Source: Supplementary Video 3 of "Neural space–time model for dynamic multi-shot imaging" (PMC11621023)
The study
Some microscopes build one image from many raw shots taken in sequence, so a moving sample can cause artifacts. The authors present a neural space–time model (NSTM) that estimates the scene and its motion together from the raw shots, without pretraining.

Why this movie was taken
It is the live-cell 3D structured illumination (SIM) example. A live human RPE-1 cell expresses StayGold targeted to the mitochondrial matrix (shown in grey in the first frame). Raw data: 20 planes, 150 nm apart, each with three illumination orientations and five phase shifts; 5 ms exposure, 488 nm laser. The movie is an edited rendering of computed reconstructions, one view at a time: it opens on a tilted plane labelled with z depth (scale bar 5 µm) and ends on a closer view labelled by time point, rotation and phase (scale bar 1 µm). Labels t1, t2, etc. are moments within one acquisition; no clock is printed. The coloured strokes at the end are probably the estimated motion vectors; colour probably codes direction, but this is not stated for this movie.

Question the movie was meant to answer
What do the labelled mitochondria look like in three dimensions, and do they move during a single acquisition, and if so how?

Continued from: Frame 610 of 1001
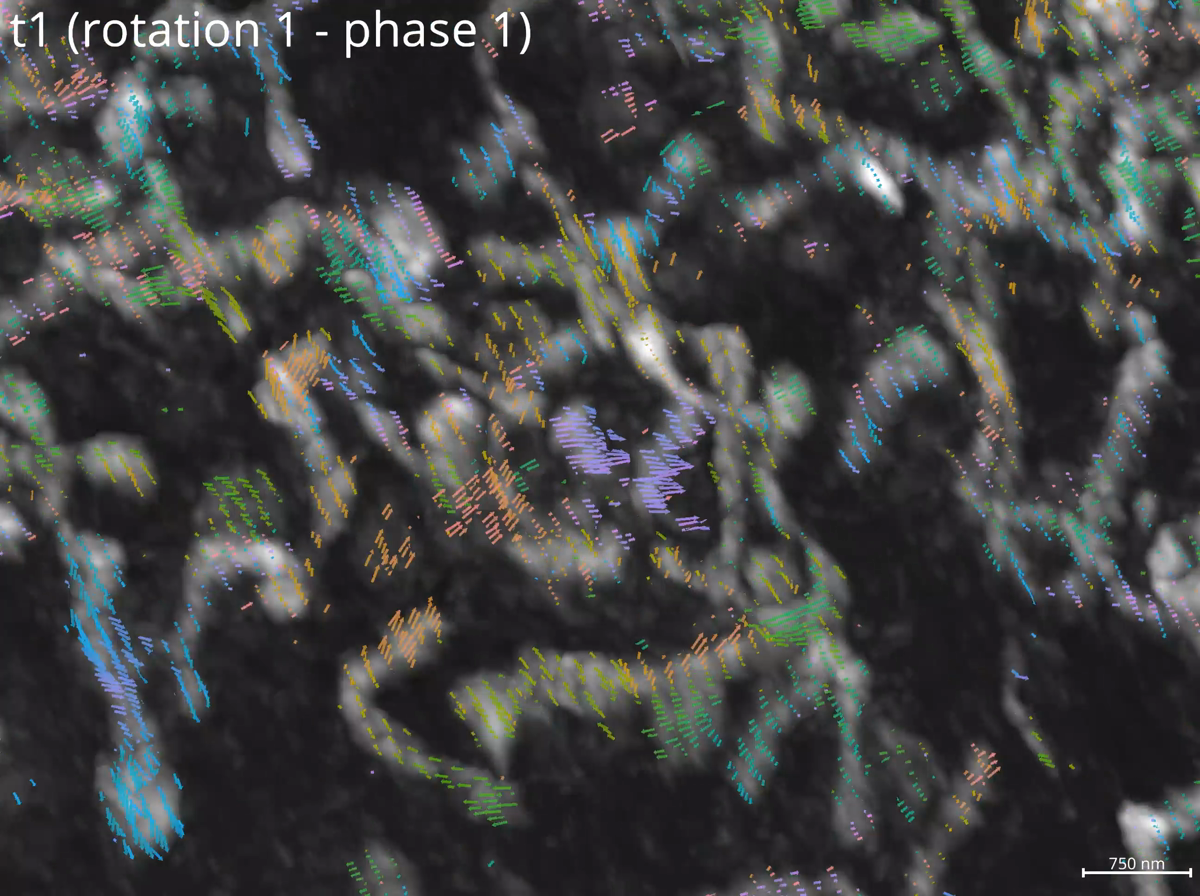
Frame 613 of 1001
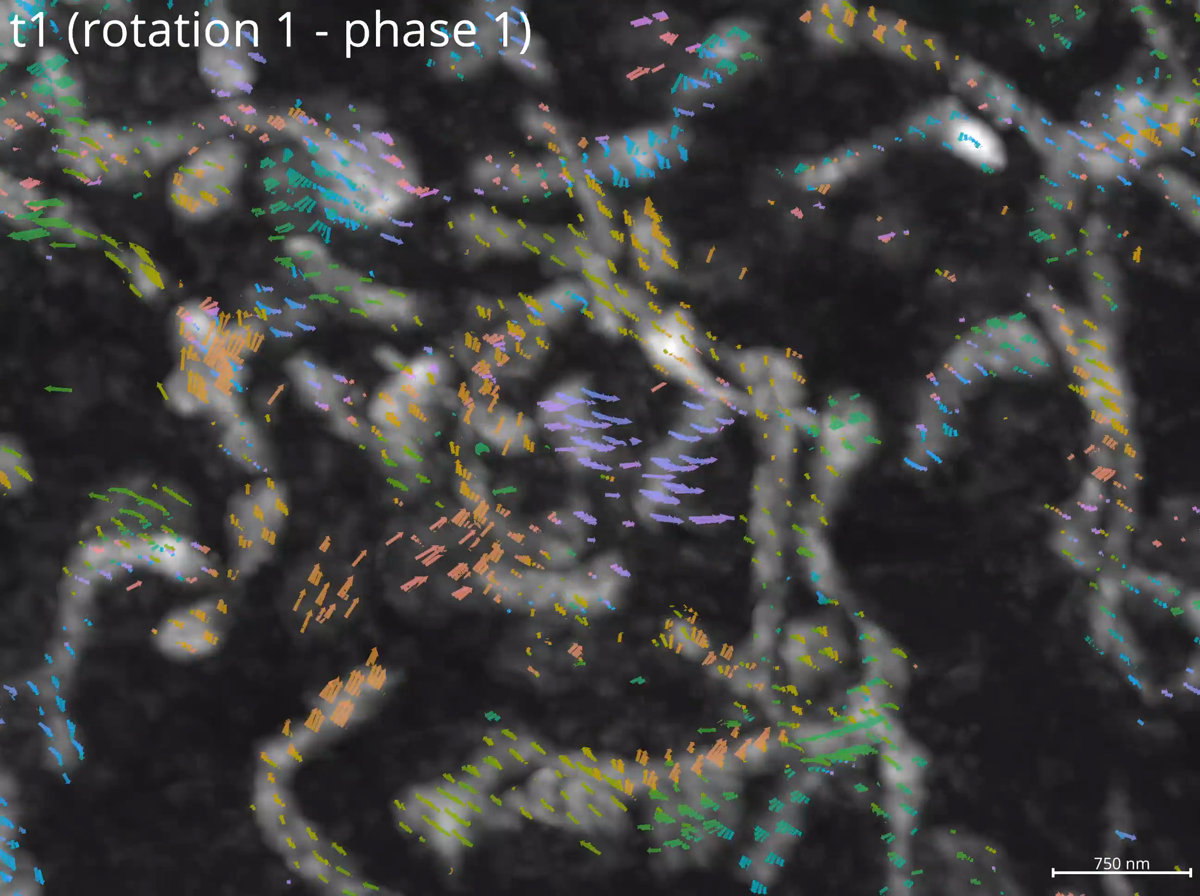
The mitochondria do not advance in time; they stay at t1 while the view turns nearly face-on and closes in, which helps separate real strokes from strokes stacked up in depth. The two short mitochondria beside a pair of parallel tubules keep strokes of about 0.2 µm, all pointing toward those tubules, so their shift is largely lateral. The tubules themselves carry only tiny strokes less than a micrometre away. Such a sharp difference suggests a local pull, perhaps by one motor-driven or actin-based force on both mitochondria, or on two arms of one bent mitochondrion.

Elsewhere, including the short branches below the long tubule, many strokes shrink to stubs. In the tilted view, vectors from successive depths probably lined up along the axial blur and looked like longer ones, so some of the motion I read there was smaller than it seemed. The long tubule's own strokes still change direction along its length, supporting flexing. The candidate for axial sliding has mostly left the view, so it remains untested.

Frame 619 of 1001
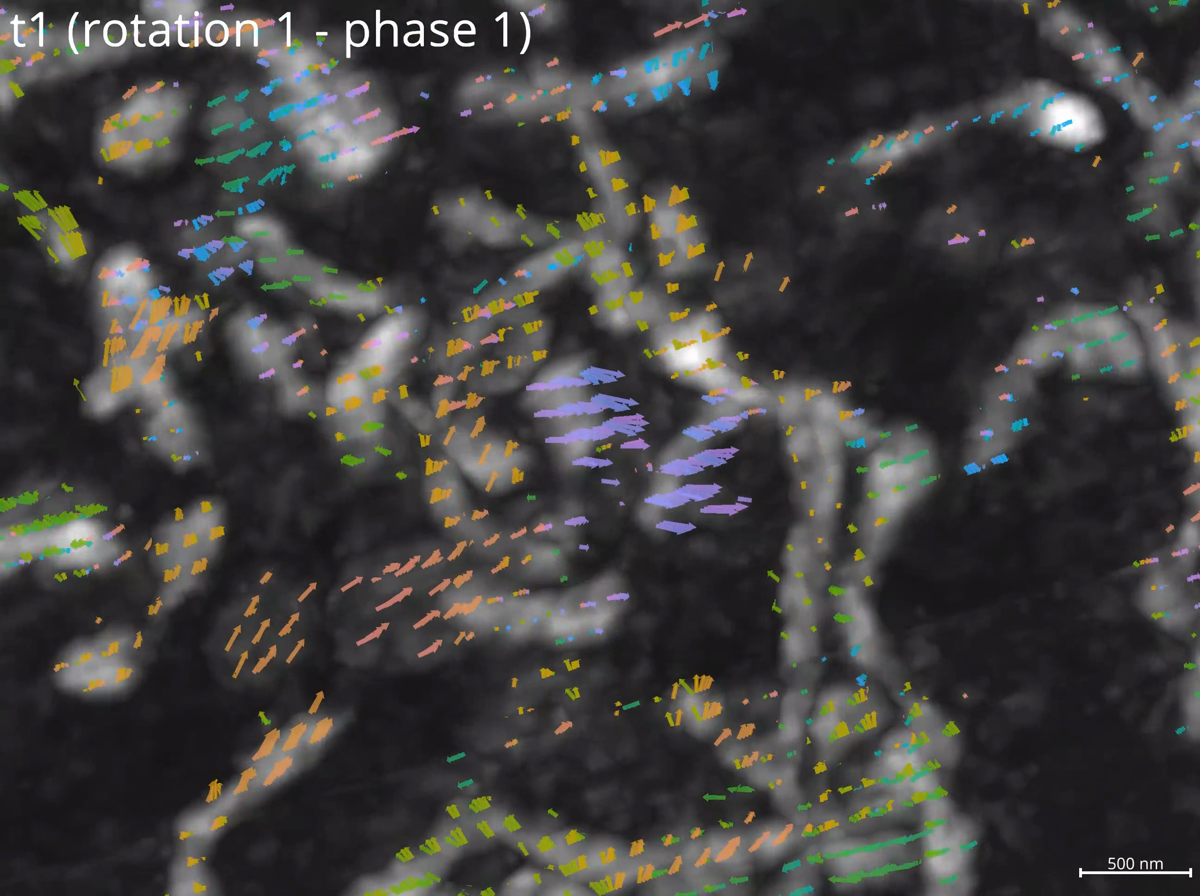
The mitochondria do not advance in time; the label stays at t1 while the view closes in and settles almost face-on. The two short mitochondria beside the parallel tubules keep their strokes of about 0.2 µm toward them, and the tubules keep only stubs, so that local, lateral displacement now looks secure.

Two dim round bodies nearby carry parallel strokes of roughly 0.1–0.2 µm, nearly uniform within each body, so each probably shifts as a unit, as a small compact organelle would if pushed or pulled. Lysosomes and swollen mitochondria could both do this, so their identity stays open.

A cross-shaped mitochondrion has strong strokes at its centre and almost none along one arm, suggesting bending about a held arm, though two crossing mitochondria would look alike. Strokes diverge between a bright mitochondrion and the dim body against it: neighbours drawing apart or one body changing shape would both fit. Neither is fission on this evidence.

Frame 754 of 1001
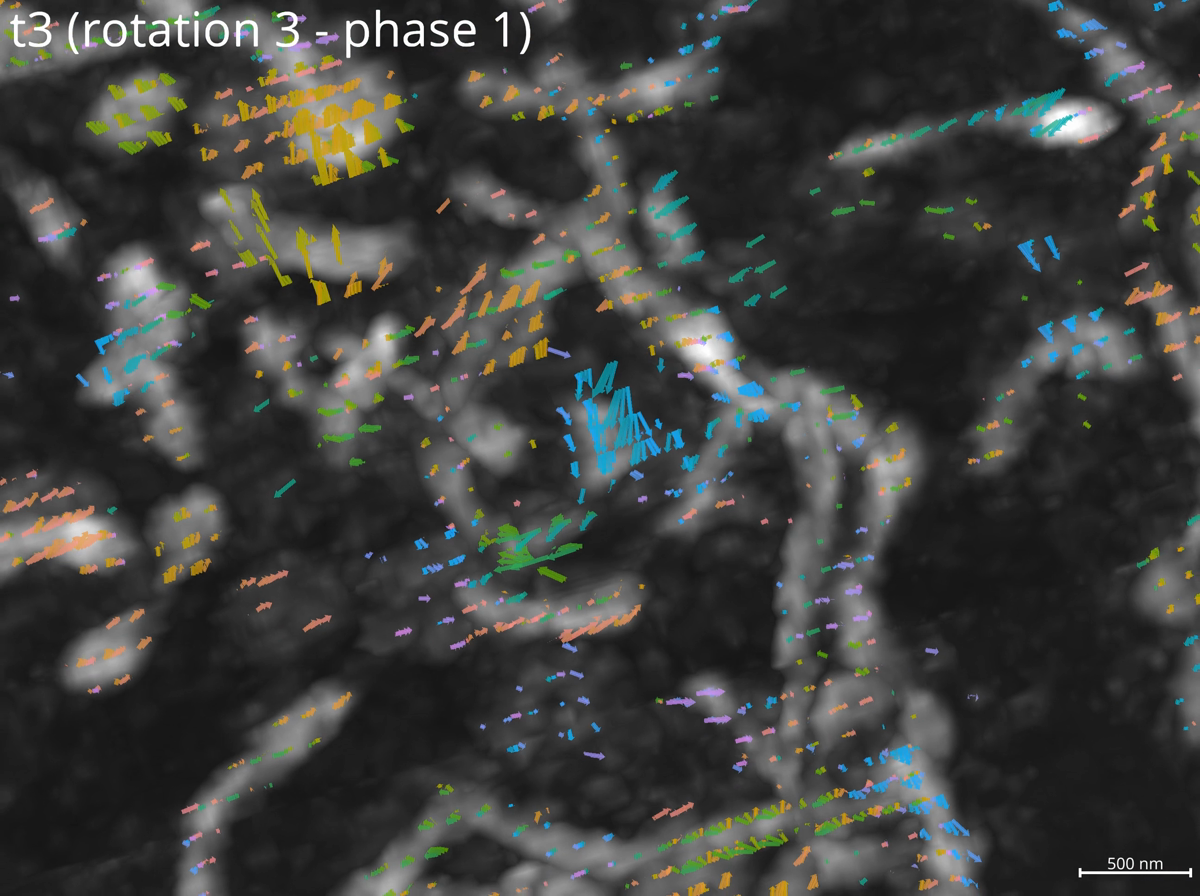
The mitochondria now do advance in time, t1 through t2 to t3, and the short ones change course instead of travelling steadily. Both beside the parallel tubules shift about 0.12–0.15 µm toward them by t2. The vectors of the one nearer the hook then turn roughly perpendicular, and by t3 its signal has left its upper part and grown at its lower end, so it has moved along its own length in that new direction; its neighbour stays put. A brief pull, then release or a new push, fits better than sustained motor transport in one direction.

A rod whose end abuts a bright mitochondrion at t1 shifts sideways by roughly 0.2 µm, mostly between t2 and t3, opening a gap. This could be fission or a kiss-and-run contact ending, but loss of simple contact is enough to explain it. The bulb-tipped tubule straightens and its tip elongates, suggesting tension or tilt.

The parallel tubules stay largely in place, and the dim round bodies' vectors become sparse, so their shared shift was not sustained. Against my earlier suggestion, the bright mitochondrion and its dim neighbour do not visibly separate.

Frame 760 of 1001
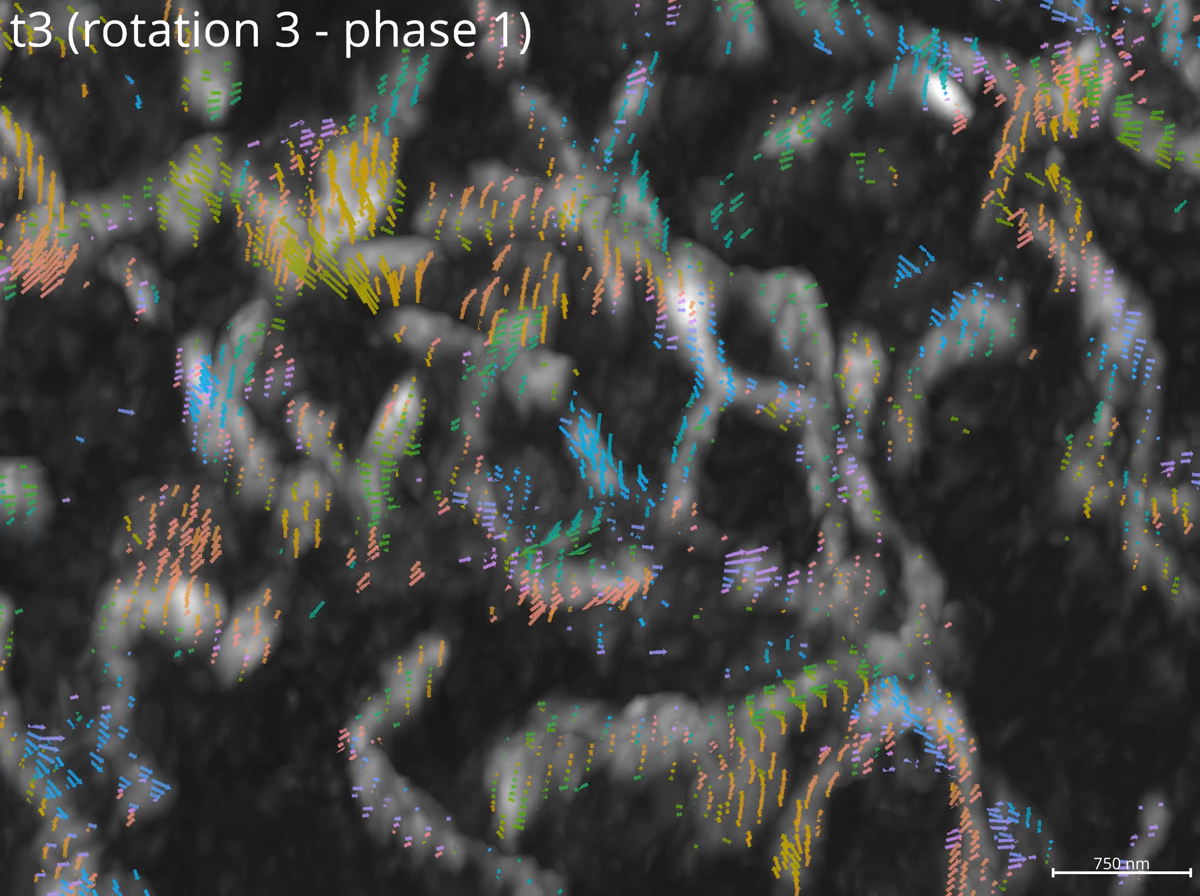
The mitochondria do not advance in time here; they stay at t3 while the view tips over. Longer strokes appear on the broad tubule below the parallel pair and on the bright mitochondrion and its bent neighbour, but these look like short vectors from successive depths strung out along the axial blur, each keeping its sideways direction. They do not show mitochondria moving through depth, which stays untested. The parallel tubules keep only stubs from this angle too, so they appear held, at least laterally.

The cross-shaped mitochondrion opens into two prongs with different vectors, making two crossing or touching mitochondria more likely than a single cross. Tilting uncovers little signal beneath the fan beside the hook. That is expected, because the vectors start from where a mitochondrion lay at t2, and this one has since moved off along them.

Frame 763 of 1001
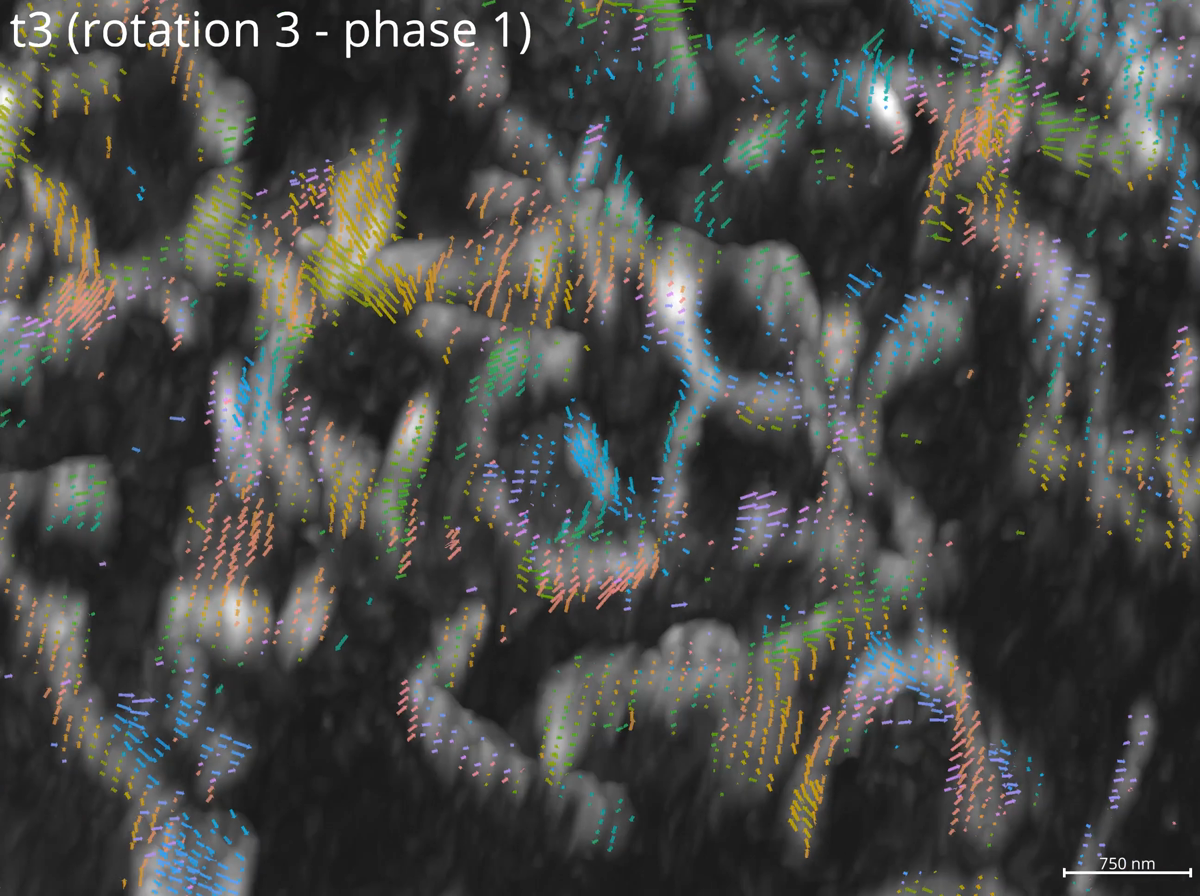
The mitochondria do not advance in time; they stay at t3 while the view tips further, which tests which contacts are real. The two prongs of the former "cross" now lie as side-by-side rods, and the dimmer one lines up with material reaching the bright mitochondrion above. This strengthens the reading of two separate mitochondria. Strokes along that dimmer column point in opposing directions, so it could be one tubule being stretched or bent, or two overlapping ones.

The tubules bordering the window next to the parallel pair stay joined on tilting, where mere overlaps at different depths should slide apart. That favours true junctions, probably made by fusion, though axial blur could bridge small gaps. By contrast, the pair's lower end looks less continuous with the arched tubule below, so that contact may be only overlap.

On the bright mitochondrion, the long strokes now part into rows of short, nearly parallel ones at successive depths, so it is shifting sideways as a unit.

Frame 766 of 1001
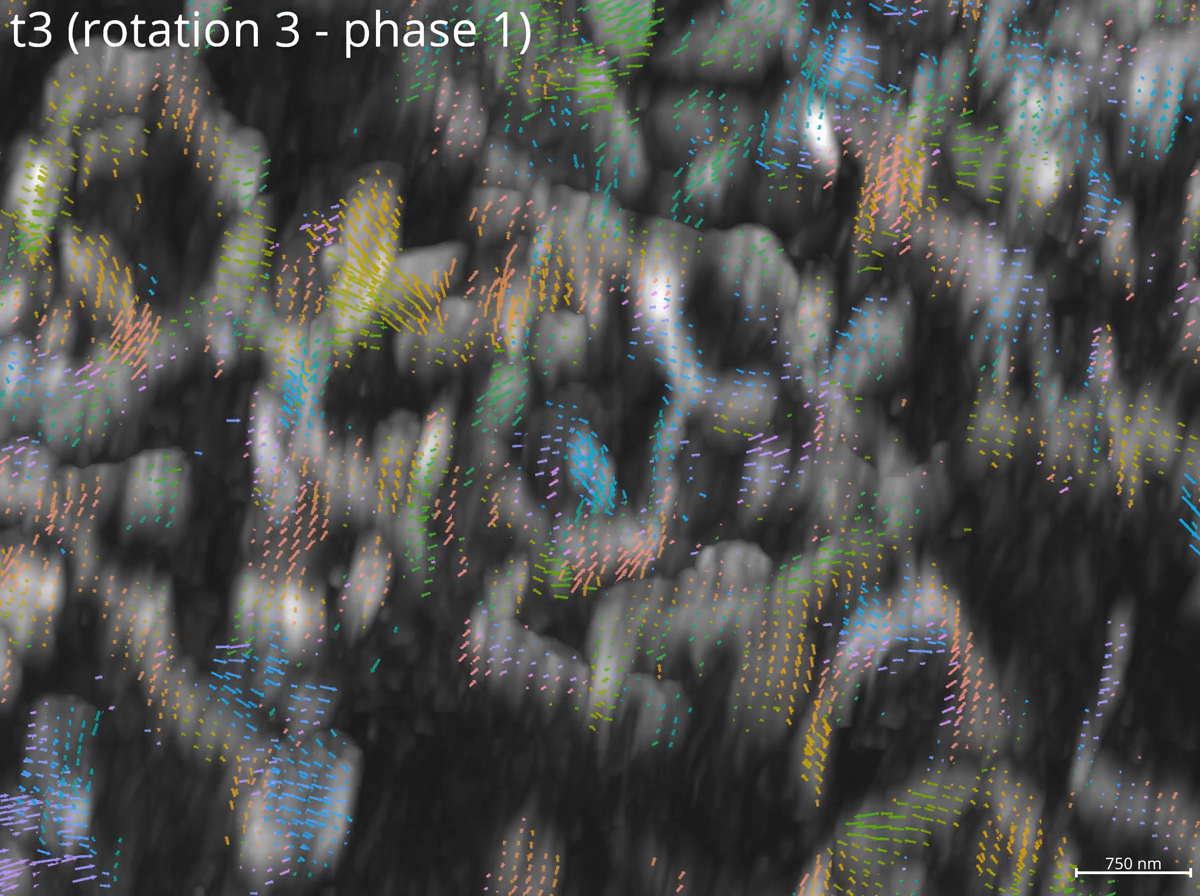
The mitochondria do not advance in time; they stay at t3 while the view tips and pulls back slightly. Around the bright mitochondrion beneath the two prongs, vectors above it run toward the prongs, while those on the dim material below run sideways and away, with only short strokes on the mitochondrion itself. One tubule held near its middle and flexed on either side would fit, but so would three overlapping mitochondria.

Farther below, a broad body roughly 0.7 µm wide carries nearly uniform strokes of about 0.15–0.2 µm. It lies where the tubule with lengthwise vectors ended in a bulb at t1, so it is probably that bulb. Its direction code is much the same as then, while the shaft behind it now carries mixed directions. The tip may thus be drawn onward without the whole tubule following, which fits pulling or stretching of its end better than sliding of the entire organelle. Its column-like height is probably mostly axial blur.

The tubules around the window remain joined at this steeper angle, further supporting real junctions.

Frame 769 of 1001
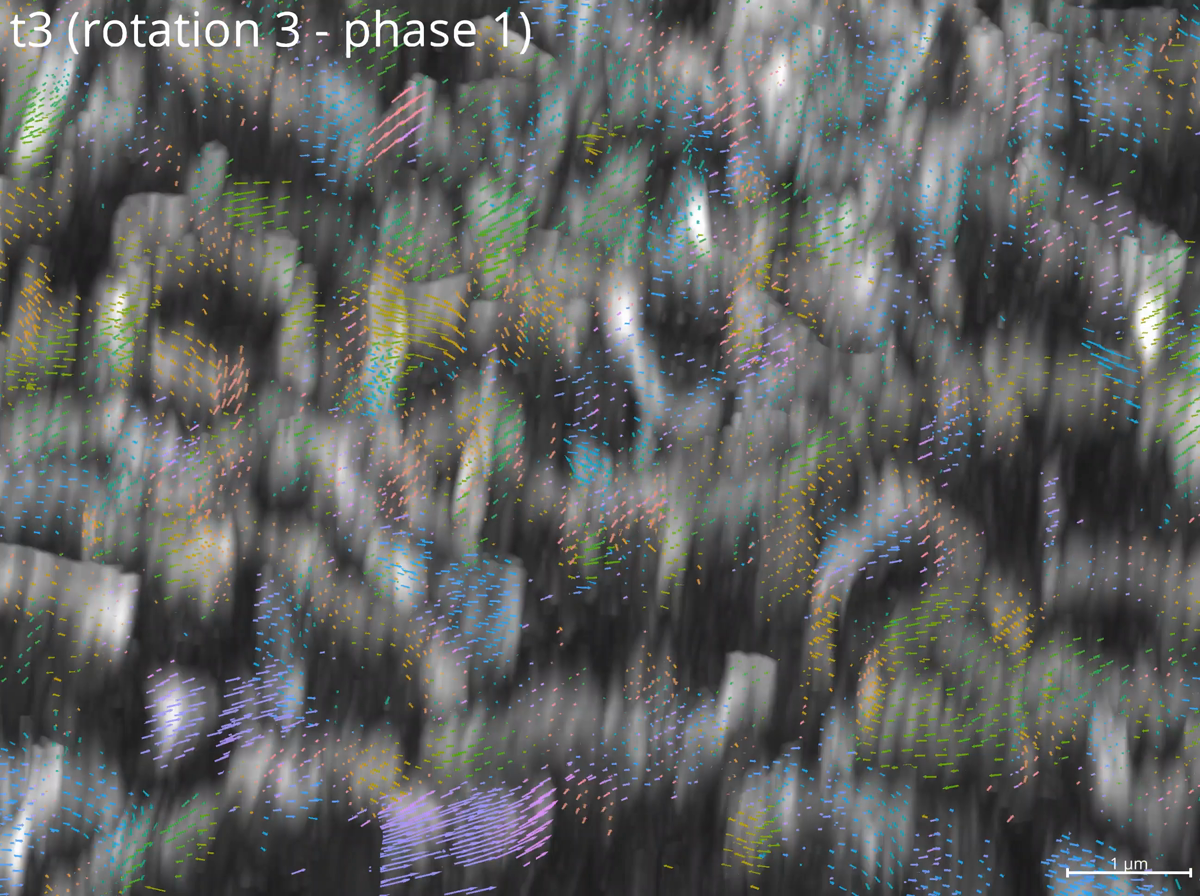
The mitochondria do not advance in time; they stay at t3 while the view tips close to edge-on and pulls back, bringing in a part of the flank where neighbours move together. A mitochondrion about 1.4 µm across carries dense strokes of roughly 0.3 µm, nearly all parallel and running along its visible width. A compact bright body and the patch beside it, 1–2 µm away, carry similarly directed strokes. One shared pull, from a common microtubule, moving ER or local cytoplasmic flow, could explain this, while weak strokes on other neighbours still rule against whole-cell drift. Motor-driven sliding is possible, but foreshortening hides the mitochondrion's true long axis.

Sideways strokes previously below the bright mitochondrion now project over it, so they probably belong to material at another depth, favouring overlap over one flexed tubule. The broad body keeps its uniform strokes, supporting lateral movement. Axial blur now turns most tubules into columns, so junctions can no longer be tested.

